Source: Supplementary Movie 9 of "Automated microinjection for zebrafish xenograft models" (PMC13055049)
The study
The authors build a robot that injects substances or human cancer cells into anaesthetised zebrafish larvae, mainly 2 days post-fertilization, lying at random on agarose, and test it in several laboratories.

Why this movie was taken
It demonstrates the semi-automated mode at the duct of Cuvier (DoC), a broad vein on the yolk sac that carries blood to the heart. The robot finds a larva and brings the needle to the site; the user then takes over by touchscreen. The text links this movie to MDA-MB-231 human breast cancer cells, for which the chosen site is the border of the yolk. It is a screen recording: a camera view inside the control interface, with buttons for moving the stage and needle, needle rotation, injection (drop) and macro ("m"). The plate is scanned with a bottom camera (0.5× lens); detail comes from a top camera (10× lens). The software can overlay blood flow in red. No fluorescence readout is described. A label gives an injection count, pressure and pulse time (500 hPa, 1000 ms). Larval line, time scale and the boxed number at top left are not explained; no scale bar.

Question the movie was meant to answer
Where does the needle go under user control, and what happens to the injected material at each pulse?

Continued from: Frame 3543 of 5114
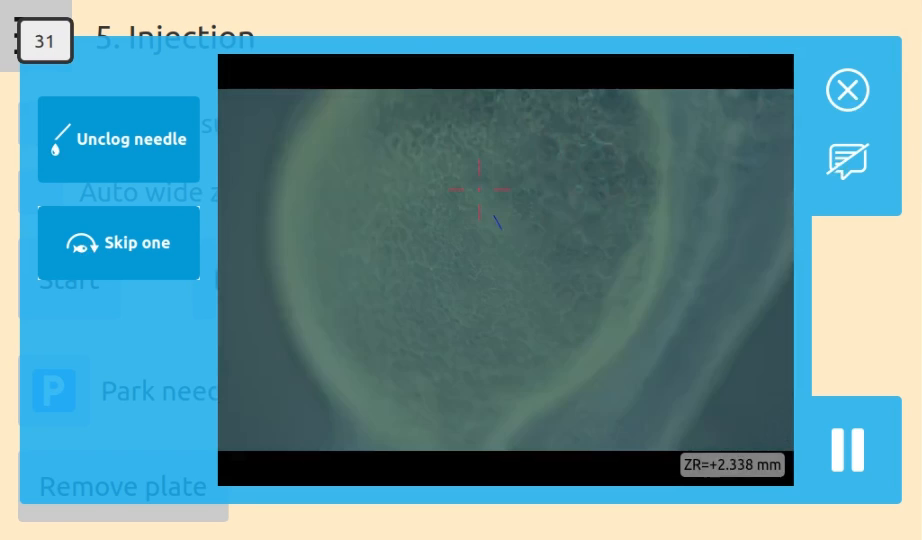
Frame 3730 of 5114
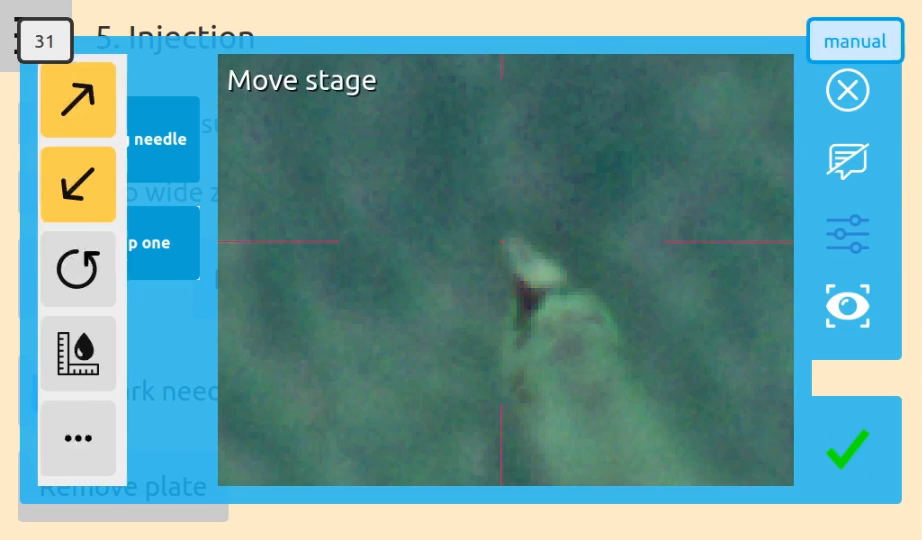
The third larva remains apparently uninjured: its yolk keeps a smooth, taut outline, and the needle is probably still above its skin. In sharp focus the yolk globules are tightly packed to the edge, with no pocket or hollow, which strengthens the case for a fresh host. The outer margin that was blurred before shows no brown crescent like the first larva's, so a blood-filled duct of Cuvier either lies beyond the view toward the head or holds too few red cells to show. The dark band along the trunk side could hold some blood, but light bending at the steep yolk edge could also explain it.

The needle reaches over mid-yolk from the trunk side and descends about 0.13 mm before the user takes over. Blurred mottling, probably yolk globules nearing focus, emerges beneath it without a dimple. The pale shape at its tip stays unchanged, favouring glass or reflection over a growing droplet. No release is evident; injecting here would risk filling yolk rather than vein.

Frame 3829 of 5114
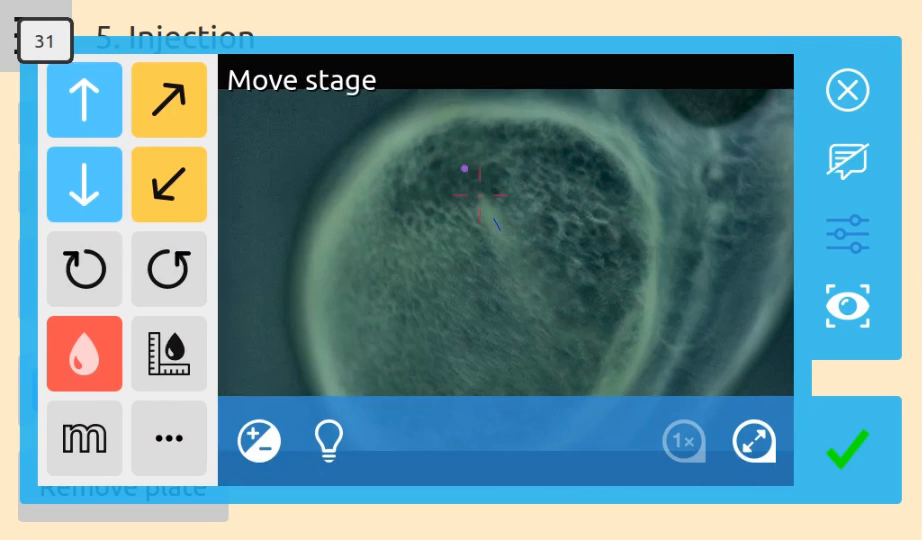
The third larva is still uninjured, and the wider view now shows why its present needle position is a poor route into the blood. A dark, rounded body beyond the trunk side of the broad yolk end is probably the pigmented eye, which supports the head-end orientation inferred earlier. The duct of Cuvier should therefore cross the yolk border on this side toward the heart, but the tip lies inside that border, over globule-filled yolk.

Packed like foam, the globules stay undisturbed beside the blurred shaft, with no dimple, so the needle is probably still above the skin. Their later softening fits refocusing, not damage.

The head-facing border, now in view, carries no obvious brown crescent; its out-of-focus rim could hide a thin layer of red cells. The trunk-side edge appears pale here, so the dark band I noted there was more likely light bending than blood. No flow is resolved, and no material is released.

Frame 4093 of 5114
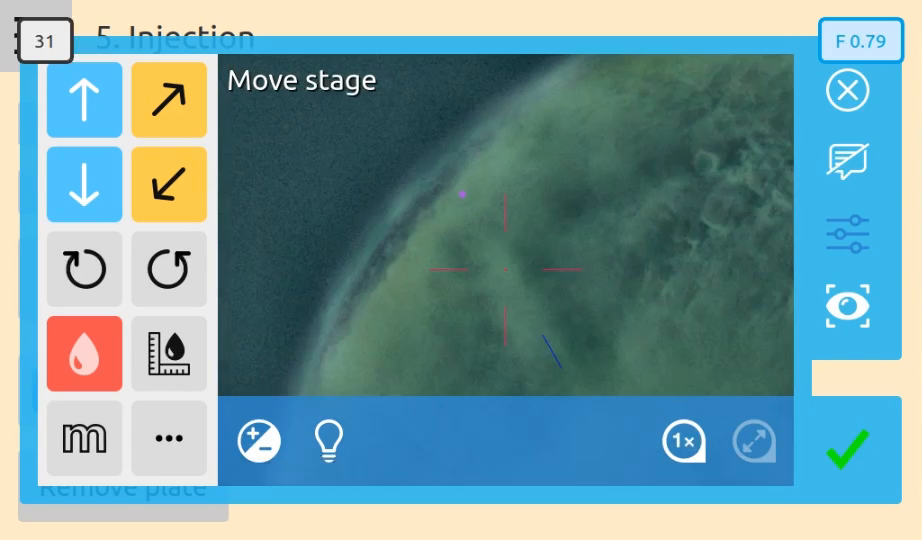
The third larva's yolk covering stretches under the needle and has probably been pierced. The stage first brings the outer border, away from the trunk, closer to the tip. During lowering in 0.010 mm steps, the smooth surface gains a small dark dimple, which stays with the tip through the first nine inward steps. By the eighteenth, the border has shifted back toward the trunk and a blurred bright spot lies behind the tip. As in the other larvae, this fits skin recoiling along the shaft after breakthrough, although defocus hides the moment itself.

Magnified and refocused, the outer border shows a thin membrane over a narrow, brownish, granular band, probably red cells in the duct of Cuvier. This corrects my last note: the likely vein is on the outer margin, not the trunk side. The band is much thinner than the first larva's crescent, so it offers a small target. The blurred tip appears to end inside it, over yolk; vein entry is unproven, and no release is evident.

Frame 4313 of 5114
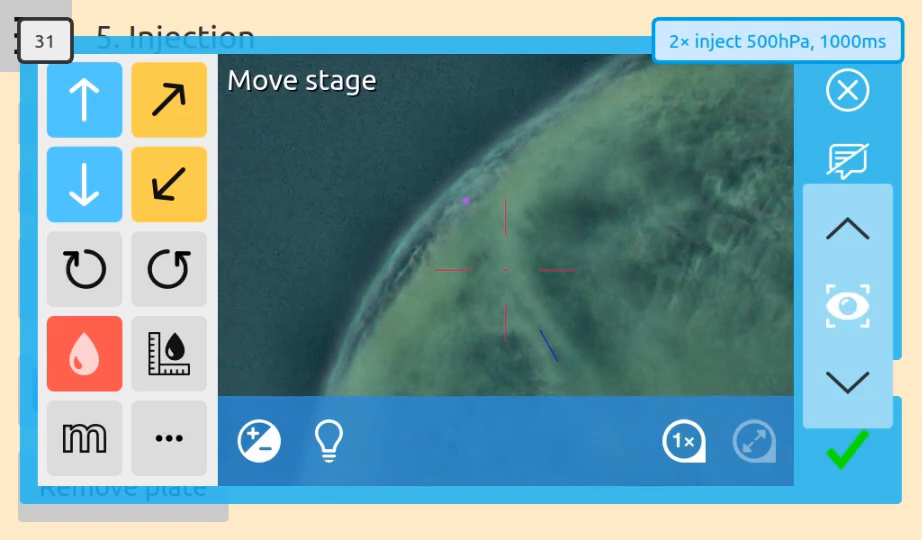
The third larva's yolk border has now received two pulses and probably a little injected material, with little of the swelling seen in the earlier hosts. Before them, focusing along the shaft shows fine folds in the yolk covering converging on it, as expected where elastic skin grips a needle at its entry site, which strengthens the case for puncture. Ten further inward steps, nominally 0.10 mm, then carry the needle toward the outer margin. The border moves slightly outward during this advance, so the tip is probably pressing on it.

Soon after the first pulse, at unchanged focus, the narrow band beneath the outer membrane turns pale and mottled beside the probable tip, and the second pulse changes it a little more. Darker granular material, probably red cells, stays unchanged farther along. This local change is what a small release of suspension into the duct of Cuvier, or the space beside it, would produce. Between pulses the band hardly changes, so rapid washout along the vein is unlikely; a tip pressed against tissue or a partly blocked needle could explain the small dose. No yolk hollow or obvious leak appears, and no individual cancer cell is resolved.

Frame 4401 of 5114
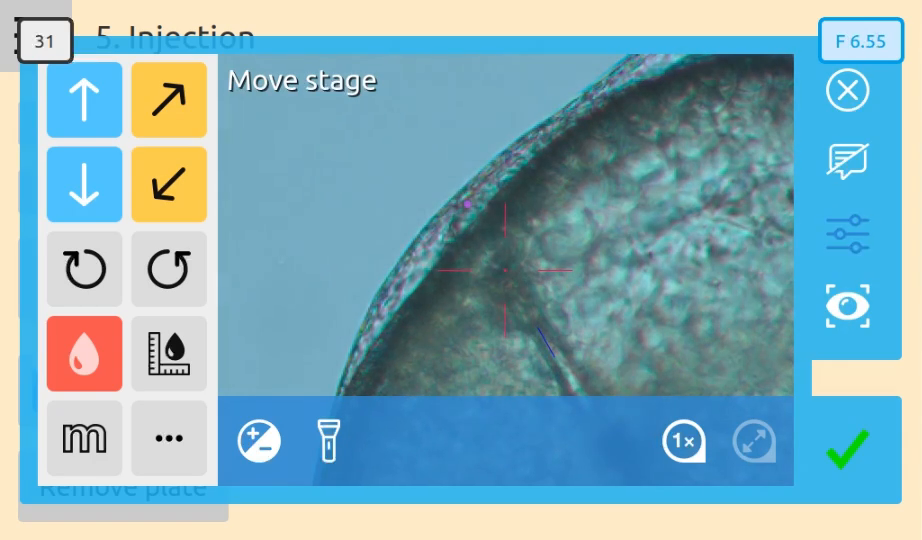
The third larva's border space proves to be filled with small, rounded grains along its whole visible length. No further pulse is seen; the change to light from below reveals the contents rather than creating them. Between the smooth yolk edge and the outer membrane, the band is broadest near the probable tip and tapers both ways, a shape that fits a thin-walled vein such as the duct of Cuvier along the yolk. Because the grains are fine and extend well beyond the spot changed by the two pulses, they are probably mostly resident blood cells. A small amount of injected suspension may lie among them, but cell type cannot be told without a label.

The grains hold their positions between successive views at steady focus, so blood in this stretch is probably stalled, perhaps because the advanced needle presses on the vein. This weakens rapid washout as the reason for the small response to the pulses. The yolk stays unhollowed, and no leak is visible, but a tissue space beside the vein remains possible.

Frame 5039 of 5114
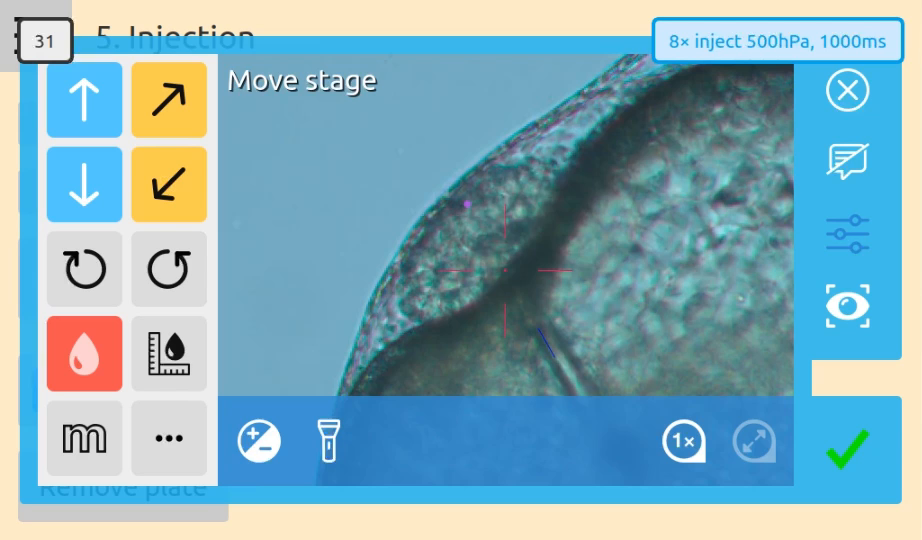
The third larva is being loaded with a compact mass of injected material, very probably a cell suspension, that stays where it is delivered. One more pulse changes little; then the needle is backed out by a 0.010 mm step, and the following pulses open the thin border band into a deep, lens-shaped pocket. Most of this growth comes by about the fourth pulse of a series of six, after which size changes little. After another outward step, growth is slight at first and clear again by the eighth pulse. Small withdrawals probably free a tip that had been pressed against tissue, although a cleared clog could do the same. The soft yolk hollows inward around the tip first; later the outer membrane also bulges slightly outward.

Coarse, crowded grains fill the pocket's middle, while paler ends hold smaller, dark bodies, probably red cells pushed aside. MDA-MB-231 cells are expected to be larger than zebrafish red cells, so this contrast fits a tumour-cell bolus, though identity is unproven.

The sharp-edged mass shows little mixing. During the quiet spell it is almost motionless, whereas the dark bodies at its ends keep shifting. Blood is therefore probably still nudged by the heartbeat up to the bolus, which blocks or lies beside the duct of Cuvier. Delivery at the yolk border is clear, entry into the circulation is not. No leak is evident.

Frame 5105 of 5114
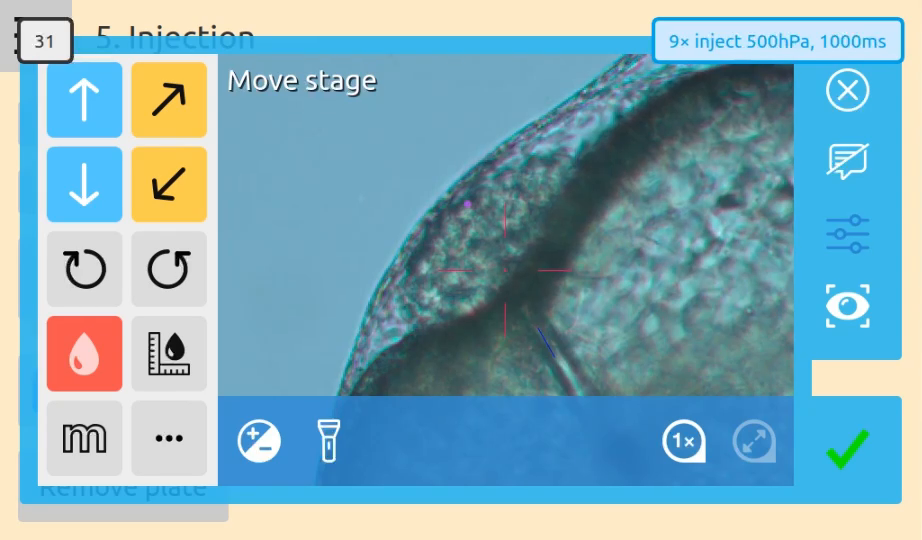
The third larva's border pocket takes up a little more injected material, and the cell-like mass stays where it is delivered. With the ninth pulse, the coarse-grained middle spreads slightly into the paler ends, and the dark yolk edge beside the tip shifts inward and broadens. The outer membrane barely moves, so the soft yolk probably absorbs most of this small added volume. The mass then holds its new shape instead of draining back, which suggests that the grains pack together and the pocket has little outflow.

No grains visibly stream toward the heart, and no leak appears. A stalled, overfilled duct of Cuvier or a space beside it still fits equally well. If these are MDA-MB-231 cells, the movie shows probable local loading at the chosen yolk border. Their entry into the circulation, survival and spread remain untested here, because the needle is still in place and the larva is not followed afterwards.

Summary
At two days, a zebrafish larva's heart drives blood through a closed circulation, and venous blood returns across the yolk through the ducts of Cuvier. In other work, MDA-MB-231 cells injected into this vein spread at once through the vasculature [PMC3978640], whereas cells placed in yolk could not do so directly.

Three larvae were treated in turn. In each, the needle crossed the yolk from the trunk side toward its outer border. The elastic covering dimpled, then probably broke and recoiled along the shaft (by frames 738, 2355 and 4093). The first pulses, given with the needle pushed far forward, did little. After small outward steps, repeated pulses filled a space between yolk and outer membrane. In the first larva, a pale pool abruptly interrupted the red-cell-rich band (frames 1376–1585). In the second, a pocket displaced blood and hollowed the yolk (frames 2421–3312), with possible leakage outside the skin. In the third, a lens-shaped pocket of coarse grains formed and stayed in place (frames 4401–5105). The first larva was seen again only at low magnification, and the others were not followed, so retention, circulation and survival remain unknown.

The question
The movie answers this partly. Under user control, the needle goes from over the yolk to the inner edge of its outer border, next to a probable blood-filled space (frames 738, 2421 and 4313). Pulses enlarge that space, with material collecting beside the tip rather than visibly streaming away (frames 1585, 3312, 5039 and 5105). Growth per pulse is uneven and depends on the needle: in the second and third larvae the pocket opens only after 0.010 mm withdrawals. Delivery at the yolk border is therefore clear. Entry into the duct of Cuvier is plausible but unproven. Nearby red cells move, but net flow is not resolved, and a space beside the vein would look similar. The material's identity as MDA-MB-231 cells is also unconfirmed.

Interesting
First, injected material stays as a compact mass while neighbouring red cells keep shifting (frames 1585, 3312 and 5039). A beating heart probably still stirs the blood, so a bolus plugging the vein, or lying beside it, explains persistence better than a stopped circulation. The third larva's border band was still before its main filling (frame 4401), so needle pressure may stall flow locally. The motion is well supported, its direction is not. Labelled cells in larvae with fluorescent vessels and red cells, filmed at high speed before and after needle removal, would separate these.

Second, the tip seems to deliver best after it is eased back (frames 1376, 3059 and 5039). Tissue pressed against the opening would explain this, and so would a clog that clears by chance. Equal dye pulses given with and without a small withdrawal would test it.

Third, the yolk yields more readily than the outer membrane, hollowing inward before the membrane bulges (frames 3312 and 5039). The yolk may cushion pressure and favour local pockets over outflow. I am moderately confident, since needle withdrawal also moves yolk. Dye pulses of measured volume with a stationary needle would test this. Granular clumps outside the second larva's skin (frames 3059–3312) may be escaped suspension, but they appear before the pocket opens and could be settled material coming into focus, so confidence in a leak is low.

